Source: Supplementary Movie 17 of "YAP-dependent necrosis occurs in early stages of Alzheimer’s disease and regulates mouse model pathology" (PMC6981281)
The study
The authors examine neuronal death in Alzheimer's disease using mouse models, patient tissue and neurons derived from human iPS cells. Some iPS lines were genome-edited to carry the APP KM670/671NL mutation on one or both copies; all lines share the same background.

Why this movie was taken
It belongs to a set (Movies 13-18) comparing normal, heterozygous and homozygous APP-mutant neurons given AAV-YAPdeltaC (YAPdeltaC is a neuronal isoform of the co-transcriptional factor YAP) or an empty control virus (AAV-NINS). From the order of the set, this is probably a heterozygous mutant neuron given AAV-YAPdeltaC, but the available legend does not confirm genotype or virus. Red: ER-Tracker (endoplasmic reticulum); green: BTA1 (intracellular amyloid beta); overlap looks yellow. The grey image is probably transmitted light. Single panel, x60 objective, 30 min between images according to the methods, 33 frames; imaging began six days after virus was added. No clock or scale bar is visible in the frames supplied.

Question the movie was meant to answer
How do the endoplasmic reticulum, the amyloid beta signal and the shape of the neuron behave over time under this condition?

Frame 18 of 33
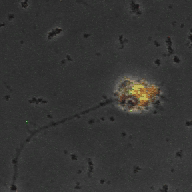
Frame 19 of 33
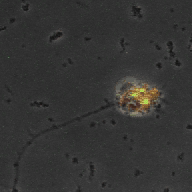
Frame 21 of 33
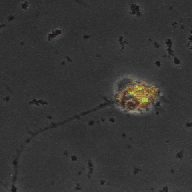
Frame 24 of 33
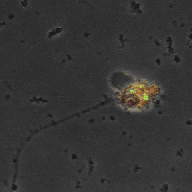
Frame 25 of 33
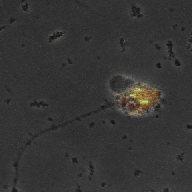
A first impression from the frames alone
A label-poor bulge forms slowly, inflates in one burst, then creeps outward for about 5 h without bursting or retracting. Seen: a faint ER-poor shoulder appears at frame 18 and a dome at 19. The dim pocket changes modestly to frame 22, more than doubles by 23, then lengthens slowly to the end. Its interior looks as clear as the medium, and neither ER-Tracker nor BTA1 fills it. Known: ordinary cortical blebs usually retract within minutes, and ballooned ER is described in transcription-repression necrosis of other neurons. Inference: a threshold event, such as cortex detachment or merging of small vacuoles, followed by slow water entry limited by membrane tension. It resembles the balloons of companion homozygous mutant neurons, so if this cell really received YAPdeltaC, it would be a cell not fully protected. The compartment inside the bulge is unknown.

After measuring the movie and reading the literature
Dying neuron balloons in the untreated control
A dying Alzheimer-mutant neuron grows a clear, lasting balloon that jumps outward once and then creeps, but the cell got the empty control virus, not the protective gene, and the paper shows this same balloon.

What cannot be tested comes first: no movie here reports pressure, cortex, volume or membrane leak, so every mechanism below is inference.

The bulge is real, in one cell. After correcting stage jumps, the upper-left edge of the cell body stays 15-17 pixels from the centre through frame 11, begins moving at frames 16-17, and reaches 27 by frame 22. It advances 4 to 5.5 pixels in the next 30 minutes, then slows. Debris and soma share one shift across that interval, so drift did not make the jump. The jump is smaller than the reader thought: the lumen more than doubles, but the whole bulge grows about a third, and the onset step is as large at some angles.

One fact changes the reading. The legend names Movie 17 as a heterozygous neuron given AAV-NINS, the empty control virus. Fig. 10g prints this very cell in that row, with arrows on this bulge. It is the authors' example of an unprotected neuron, not an escape from YAPdeltaC.

Pale, lasting balloons appear in 3 of 5 other movies opened: untreated heterozygous, untreated homozygous and homozygous with empty virus. I saw none in the sampled frames of the normal empty-virus or heterozygous YAPdeltaC movies. These are selected fields and do not test rescue. The late jump was absent in the one other balloon measured.

The compartment is unsettled. ER-Tracker outlines the balloons in Movies 8 and 9, but forms no closed rim here or in Movie 18. Fig. 6b shows a labelled rim. Fig. 8b shows EGFP-YAPdeltaC filling a balloon that grows for 8 hours and leaks, which could fit a blister of cytosol although the authors call it ER.

I also tested whether the neurite collapses before the balloon. It does here, 1.5-2 hours ahead, and in Movie 9. In Movie 8 the order is reversed: the balloon is present about ten frames before the process fades. With 2 of 3 cells, this is not a rule.

Verdict: observation confirmed, with earlier onset and a milder jump; the YAPdeltaC inference is wrong; the balloon and its hours-long growth are already in the source paper. What remains is one radius curve from one cell. Minute-scale imaging with ER-lumen, plasma-membrane and leak markers would decide the compartment.

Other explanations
1. Escape from YAPdeltaC protection: contradicted by the legend and Fig. 10g. Probability 0.01.

2. Halo beside a rolled soma, focus or drift: against it, debris and soma register identically at the jump, other edges are still, and the lumen is darker than background inside an advancing rim. Probability 0.03.

3. Cyclic blebbing: no clear retraction over 17 frames, but 30 min sampling could miss short cycles. Probability 0.05.

4. Plasma-membrane blister: for it, label-free lumen and no closed ER-Tracker rim in this cell, and EGFP-YAPdeltaC inside a balloon in Fig. 8b. Against it, ER-Tracker-positive rims in Movies 8 and 9 and Fig. 6b, although the dye may mark other membranes in a damaged cell (inference). About 0.5; compatible with the main explanation.

5. Threshold release (cortex detachment or vacuole fusion) then tension-limited water entry: the needed tests (pressure, cortex, volume, osmotic shift) cannot be run. The one other balloon measured, Movie 9, rises and slows without a separate late jump, so the two-step course is 1 of 2 balloons measured. Probability not assignable; no evidence specific to it.

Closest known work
PMC6981281 (opened; source, nearest): same cell, same bulge, called ER ballooning; Fig. 8b shows hours-long growth in another cell. Left as new: only a radius curve with one 30 min jump in one cell.

PMC5341362 (opened, passages): TRIAD necrosis in Huntington's disease with extremely expanded ER by electron microscopy; fixed tissue, no growth kinetics.

PMC8251586 (opened, passages): review by this group restating that intracellular amyloid is followed by ER expansion and rupture.

PMC4855646 (opened; no match for balloon, time-lapse, ER-Tracker or rupture): TRIAD signalling.

PMC3758302 (abstract opening only): separates swelling from pathological blebbing in excitotoxic cortical neurons; different insult.

PMC4632591 (abstract opening only): blebs that expand and retract; contrasts with this lasting bulge.

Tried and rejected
- Outer radius by fixed grey threshold: failed once the rim dimmed after frame 22; replaced by peak tracking.
- Lumen area by threshold: leaks into background at higher thresholds and in frames 28, 32 and 33; used only to frame 25.
- Drift as cause of the jump: rejected.
- ER dye rim here: no closed rim found, although the same map finds rims in Movies 8 and 9.
- BTA1 rising before ballooning as in Fig. 6c: the bright-end green falls here, 111-148 in most early frames to 49-73 late; bleaching not separated.
- Late jump in Movie 9: not seen.
- Neurite fading first as a rule: contradicted by Movie 8.
- Balloon always lasting and growing: Movie 8's balloons look smaller or flatter by frames 42-44.
- Neurite contrast in Movie 18: not measured; no neurite could be assigned cleanly to its ballooning cell.

